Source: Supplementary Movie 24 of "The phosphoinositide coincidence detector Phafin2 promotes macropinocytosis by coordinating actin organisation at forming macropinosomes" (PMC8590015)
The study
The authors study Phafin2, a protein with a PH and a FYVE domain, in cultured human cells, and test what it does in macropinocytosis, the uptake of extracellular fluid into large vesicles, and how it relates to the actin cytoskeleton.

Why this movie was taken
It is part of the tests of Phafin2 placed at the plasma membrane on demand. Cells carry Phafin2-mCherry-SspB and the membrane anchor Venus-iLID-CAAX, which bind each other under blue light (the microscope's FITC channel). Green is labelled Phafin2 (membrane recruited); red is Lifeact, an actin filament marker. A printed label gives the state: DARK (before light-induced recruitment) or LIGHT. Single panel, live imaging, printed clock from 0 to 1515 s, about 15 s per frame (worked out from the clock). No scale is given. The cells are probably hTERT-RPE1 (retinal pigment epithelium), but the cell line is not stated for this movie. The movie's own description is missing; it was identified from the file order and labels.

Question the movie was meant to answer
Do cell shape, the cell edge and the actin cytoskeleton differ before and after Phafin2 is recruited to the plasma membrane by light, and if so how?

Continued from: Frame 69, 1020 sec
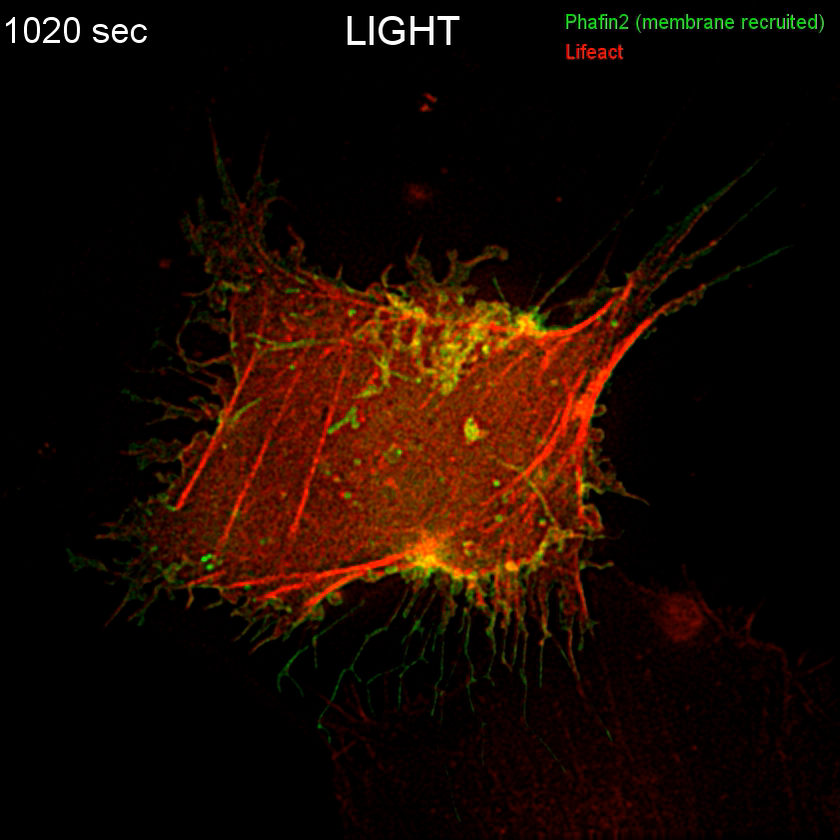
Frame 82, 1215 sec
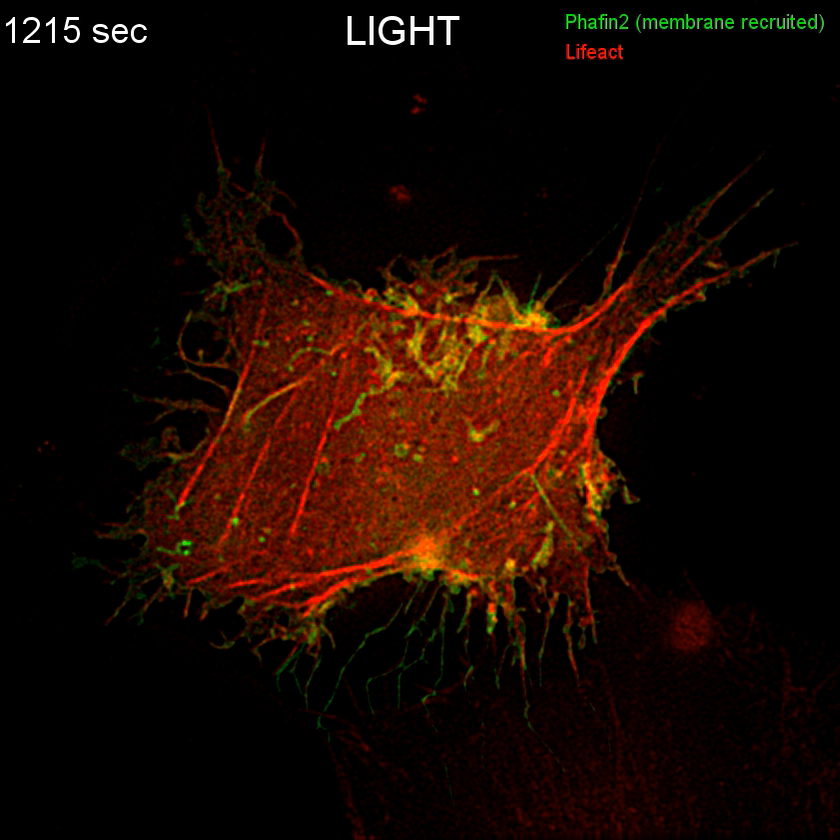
The cell re-spreads its lower-right corner and strengthens contractile actin elsewhere, so Phafin2 recruitment has not caused progressive collapse. Lifeact-containing cytoplasm fills in beyond the inward fold, which separates from the edge by about 1110 s and shortens into an isolated band, probably a dorsal fold. Along the upper margin, a continuous Lifeact cable becomes distinct as the overlying folds thin to coarser branches; it may have thickened, or simply been uncovered. Lifeact also looks relatively stronger in the extension's outer strands, suggesting actin returns, although Phafin2 fading could contribute.

Membrane activity continues locally. On the concave flank, small lobes crowd together from about 1155 s and become a crumpled, Lifeact- and Phafin2-rich cluster, consistent with blebs being refilled by actin. The mid-cell crown grows a tail at 1080 to 1110 s, then shrinks to a small curl in the same place. It has opened and tightened there before, so it is more likely a persistent fold or clustered membrane than a ruffle closing into a macropinosome. Nearby, a Phafin2-lined ring persists. The central stress fibres hold, so their earlier dimming has not led to disassembly.

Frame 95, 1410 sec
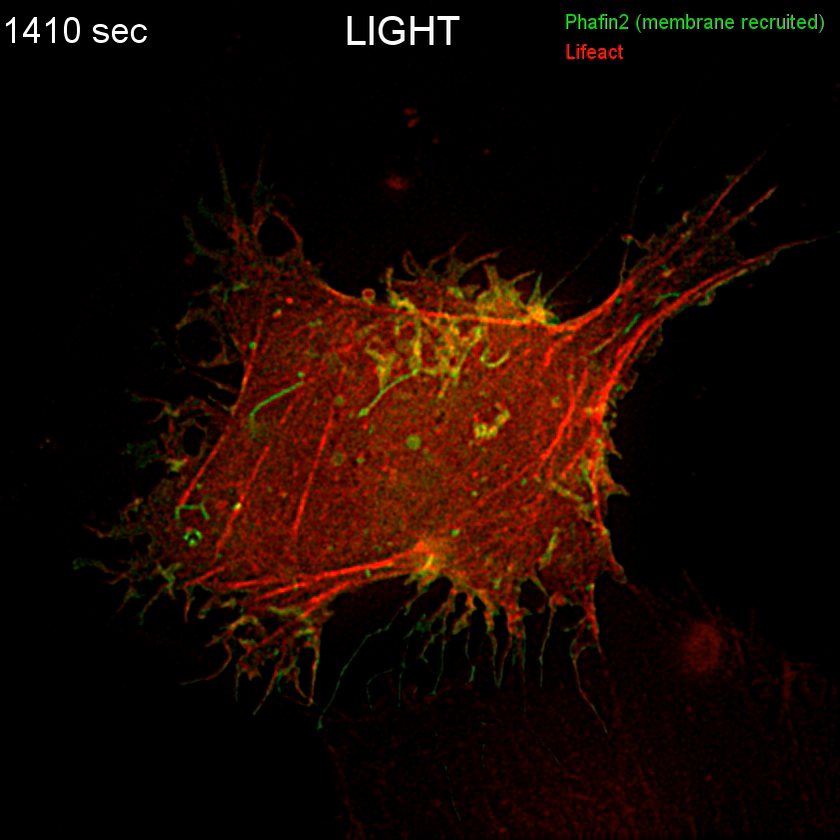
The cell tightens its concave flank while pushing out actin-containing fingers elsewhere, so its edge under light remains in active remodelling, not runaway blebbing or collapse; its body even regains a few per cent of its area. The crumpled cluster on that flank breaks up between about 1245 and 1320 s, leaving internal folds, a straighter Lifeact-lined border by 1350 s and a few small pointed lobes. This supports cortex reassembly and contraction after blebbing. At the lower-left margin, a branched, Lifeact-containing protrusion grows from about 1275 s, so actin-based protrusion continues.

The mid-cell curl reopens into a larger loop by 1380 s. This is again what a persistent fold or clustered membrane that keeps changing shape would do.

Phafin2 also marks sharper strands with little Lifeact: the one left of centre loses its earlier Lifeact signal, and a branched one appears beside the lower-left ringed vesicle by about 1305 s. These are probably membrane tubules or folds that lack or have shed actin. The nearby Phafin2 ring lasts, and the main stress fibres hold.

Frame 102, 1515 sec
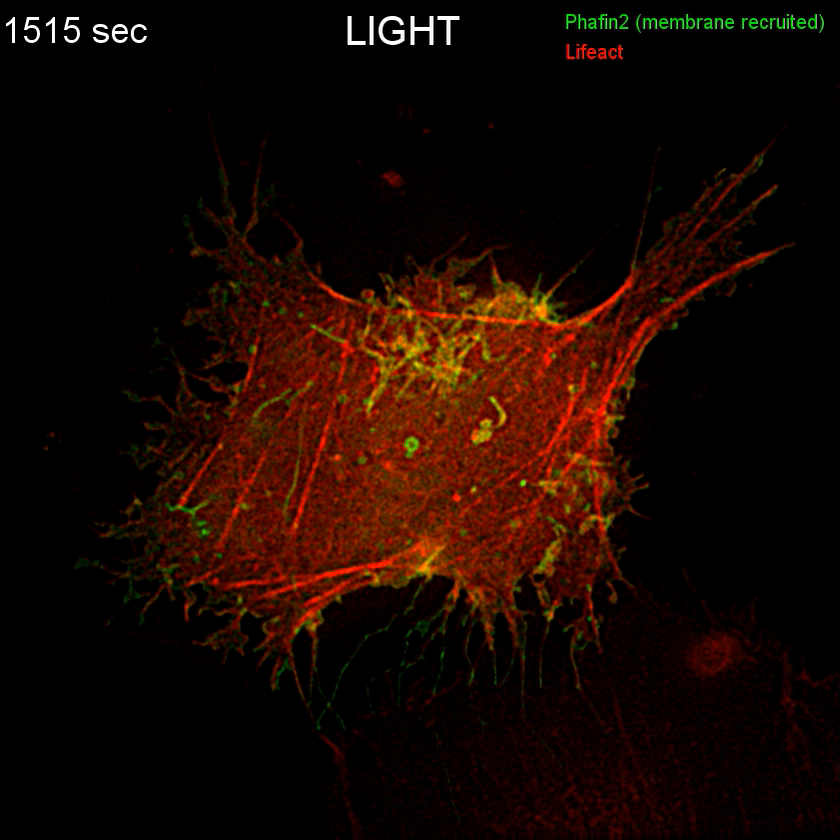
The cell ends the movie still remodelling its membrane, with its main stress fibres intact though fainter. At the lower-left margin, the branched protrusion draws back into shorter fingers, so that advance was transient, while small lobes and folds form again along the concave flank. The mid-cell loop gathers into a knot by 1470 s and then extends a hooked tail, again behaving as a changing fold without visible macropinosome closure. New Phafin2 strands appear, one beside a central stress fibre from about 1485 s. They are probably tubules or folds, perhaps following the cytoskeleton. The mid-cell Phafin2 ring sharpens and has a smaller vesicle beside it by 1515 s; fusion or budding cannot be told apart.

Overall, Phafin2 recruitment is followed by blebbing and modest retraction, then more actin-filled fingers and folds, mainly at the edge and probably the upper surface. Without a return to darkness or a light-only control, this movie alone does not prove the cause. A companion movie of the study points the same way: another cell blebs after rapamycin, not light, brings Phafin2 to the membrane.

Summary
A spread cell balances contractile stress fibres against actin-driven protrusion at its edge, with a cortex holding the membrane to actin. In the dark (0 to 300 s), Phafin2 is mostly cytosolic with vesicle-like puncta, while the edge already cycles between lacy sheets, ruffles and spikes and begins to withdraw. The light label appears at 315 s, probably after a pause the clock omits, with Phafin2 still unrecruited. From 330 s Phafin2 outlines the margin, levelling off by about 360 s, consistent with iLID capturing SspB. Lifeact falls along the left rim, and rounded, Lifeact-poor lobes multiply; by 495 s they line the left margin. On the concave flank several shrink as Lifeact builds up, as blebs do when the cortex reassembles. The lower lobe has withdrawn, leaving thin strands, and the extension loses Lifeact until about 825 s, then partly regains it. By 1020 s crooked, branched fingers largely replace blebs, and folds cluster beneath the upper margin. At 1515 s the cell is still remodelling, with its main stress fibres present. No macropinosome closure was visible.

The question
The movie answers partly. Edge behaviour differs clearly: spikes and lacy ruffles in the dark (0, 270 s), Phafin2-outlined blebs in the light (495 s), then branched fingers and surface folds (1020, 1515 s). Overall shape changes moderately: the cell body loses about 14 per cent of its area between 345 and 825 s, mainly at the lower margin, then stabilises and re-spreads slightly. It had already lost about 7 per cent between 105 and 300 s, so light did not visibly speed retraction. Actin changes are mostly peripheral: relative to the interior, Lifeact at the left rim falls from about 0.7 in the dark to 0.4 by 495 s, then mostly recovers. The flank bundles thicken until about 825 s and thin later; the central stress fibres persist but fade. This movie alone does not establish the cause: it is one cell, its edge was active and its lobe collapsed before recruitment, and membrane labelling makes thin structures easier to see. Two companion movies of the study support a Phafin2 effect: another cell blebs and retracts under light, and one blebs after rapamycin-induced recruitment, which argues against blue light alone. A tag lacking Phafin2 and a return to darkness are still missing here.

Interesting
First, blebs give way to actin-containing fingers between about 825 and 1020 s, as Lifeact returns to the left rim. Actin may refill and deform blebs, or the cell may adapt to weaker membrane-cortex attachment. The order is fairly certain, the mechanism is not. Imaging ezrin and myosin II, with Arp2/3 or myosin inhibition, would test it.

Second, branched strands below the lower margin carry Phafin2 but little Lifeact at 1020 and 1515 s. They are probably retraction fibres emptied of actin; bleaching or low Lifeact signal could mislead. An independent membrane dye, phalloidin and electron microscopy would help.

Third, a fold network beneath the upper margin persists for hundreds of seconds, and its faint precursors predate light. It may store surplus membrane or represent ruffles that fail to close. I am moderately confident that it is folded membrane, less so that light strengthened it. Volumetric imaging with fluid-phase dextran, against a membrane-recruited tag lacking Phafin2, would separate these ideas.

